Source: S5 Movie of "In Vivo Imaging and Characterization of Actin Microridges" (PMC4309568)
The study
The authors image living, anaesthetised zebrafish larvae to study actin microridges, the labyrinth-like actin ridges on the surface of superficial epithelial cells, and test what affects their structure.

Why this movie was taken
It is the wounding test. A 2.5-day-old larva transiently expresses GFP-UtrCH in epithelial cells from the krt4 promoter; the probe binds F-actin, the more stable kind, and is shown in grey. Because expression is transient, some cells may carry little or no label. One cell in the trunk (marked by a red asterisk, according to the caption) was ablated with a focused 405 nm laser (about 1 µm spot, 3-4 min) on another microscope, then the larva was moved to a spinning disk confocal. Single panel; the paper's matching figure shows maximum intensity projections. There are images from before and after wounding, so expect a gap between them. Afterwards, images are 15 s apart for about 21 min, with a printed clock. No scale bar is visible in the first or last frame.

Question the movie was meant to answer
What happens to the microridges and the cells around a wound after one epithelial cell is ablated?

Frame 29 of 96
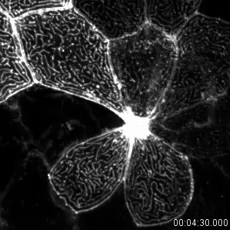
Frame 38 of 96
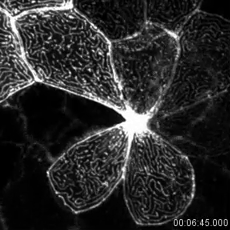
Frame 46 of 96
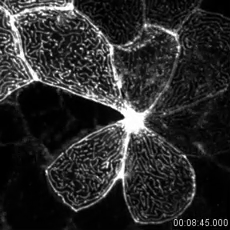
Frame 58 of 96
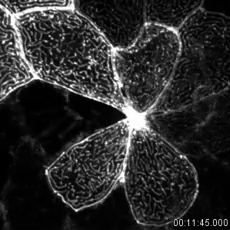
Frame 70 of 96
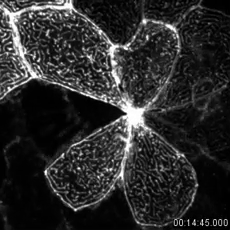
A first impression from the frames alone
After the hole closes, the closure point keeps travelling toward the upper central cell. Seen: from 4:30 to 21:15 the F-actin mass moves toward the upper central cell, clearly more than the outer corners of the surrounding cells do, while the far ends of the lower cells hardly move. The lower cells therefore lengthen while the upper central cell shortens. Inference: force around the closed wound is unbalanced, so the site is not a symmetric purse-string at rest. The upper central cell may be contracting, or the lower cells may be advancing. Part of the motion is whole-sheet drift, but drift alone would not leave the lower far ends in place.

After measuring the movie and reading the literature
A closed skin wound keeps drifting sideways
In one fish larva, the point where a one-cell skin wound had closed moved about 4 micrometres over the next 17 minutes while the two labelled cells below it lengthened; the cell above shortened only on one side and only for the first part, so what drives the movement is unknown.

When one periderm cell is killed in a zebrafish larva, its neighbours draw together into an actin-rich rosette. In this movie the hole is still visible in frame 27 and gone by frame 29. The first reader noticed that the rosette then keeps travelling toward the upper central cell.

The cause cannot be tested here: there is one wound, no force measurement and no z-stack, and 0 of 4 other movies opened contains a wound. What follows is description, with inference marked.

The motion is real in the projection. The site rises 15.6 px, about 4.2 µm, between 4.5 and 21 min, and 7 of 7 ways of locating it agree in direction, including its upper edge alone, so shrinking of the saturated mass is not the explanation. The far ends of the lower cells move only 1-3 px, and 4 of 4 lower lengths increase, by 7-15%. In unwounded S4, vertex-pair distances change by at most 5.9% in 17 minutes, so three of the four lower changes are clearly above ordinary variation and the fourth is marginal.

Two parts of the description fail. The upper outer corners are not all left behind: the upper right corner moves 14 px, almost as far as the site. And the upper central cell does not shorten as a whole: its left side loses 14%, its middle 6% and its right side nothing.

Timing bears on the proposed cause. The upper cell loses about 13% of its area by 10.5 min, as its upper left edge buckles inward, and its mean length stops falling at about 12.75 min (left 11.75, middle 8.75), whereas the site goes on moving. Contraction of that cell could therefore contribute early but does not obviously explain the later travel. I had read this as two clean successive steps. The breakpoint fit goes against that: the lower cells lengthen throughout, and only 2 of 4 measures speed up.

I infer that later the rosette and upper central cell move together and stretch the lower cells. Against a broad pull by the upper sheet, 5 of 5 other upper and side corners move less than the site in that period. Active advance of the lower cells remains open. Rigid tilt fits poorly, since lower distal spacings change at most 3%, but bending of the larva is not excluded.

Fig 3C displays the altered shapes and the text mentions cell shape change, but the passages read do not mention post-closure travel. The nearest paper opened, PMC3994776, shows side-dependent neighbour stretching during closure in Drosophila. What remains new is continued travel after closure, in one wound: a modest case of a known kind. Z-stacks of the authors' other experiments would settle whether it repeats.

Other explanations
1) The upper central cell contracts and reels the site in: fits until about 9-13 min (area -13%, D -14%). Against: afterwards its length is flat and its area slightly up while the site still moves 7-10 px, and F never shortens early. Plausible for the first part; about 20% as main cause throughout.
2) The lower cells advance or push: their steady lengthening, possible lower-right area gain (about 6%) and S-J growth (+32%, but J has 4 px tracking error) fit. Against: lower-left area is flat; no protrusion resolvable in saturated actin. About 20%.
3) Tilt, bending or slip of the larva, projected: distances among lower distal points (K-M, H-K, J-M, H-I) change at most 3% while S-M grows 15%, and D moves down then up, so rigid tilt fits poorly. Slow bending is not excluded. About 15-20%.
4) Shrinking of the saturated mass: its lower edge retreats more than its upper edge, but the upper edge itself moves 11.4 px. Adds a few px; under 5% alone.
5) Uniform drift: excluded; lower ends move 1-3 px.

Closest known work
Nearest: PMC3994776 (passages opened), Drosophila embryo wounds: front-row cells elongate about 30% by side, several rows stretch and rearrange. Same: side-dependent neighbour elongation around a purse-string wound. Differs: during closure. Left as new: continued travel of the site and lengthening of lower neighbours after closure, in 1 zebrafish periderm wound.
PMC12731943 (passages opened): model of cells elongated near healed wounds, elastic against plastic response. Same: shape after closure. Differs: Drosophila; no site displacement in the passages read.
PMC8126771 (passages opened): mouse neuropore closes asymmetrically, attributed to tissue geometry and not tension. Differs: large gap, hours, during closure.
PMC10328535 (passages opened): zebrafish periderm closes in about 10 min after extrusion; no site travel in the passages read.
PMC7721437 (passages opened): cites purse-string contraction of the superficial layer in larval zebrafish.
PMC5665469 (passages opened): ring force in laser-damaged zebrafish enveloping layer; no site displacement in the passages read.

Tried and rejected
My first version said upper shortening and lower stretching were successive; an independent breakpoint fit does not support that for the lower cells (0.51 then 0.75 %/min; H slows), so it is withdrawn and only the upper cell's stop is kept. It also said the upper sheet carries the site; 5 of 5 other corners move less than the site, so this is narrowed to the upper central cell. Affine fit of 12 corners leaves the site 10.4 px off, but also F and K about 5 px, so it is crude. Uniform drift and blob shrinkage rejected. First lower-right segmentation failed, the second still fails at frame 96. Optical flow is 2-4 px too large at lower ends and wrong over unlabelled cells; qualitative only. Automatic S4 corners failed and were replaced by eight hand-chosen vertices.

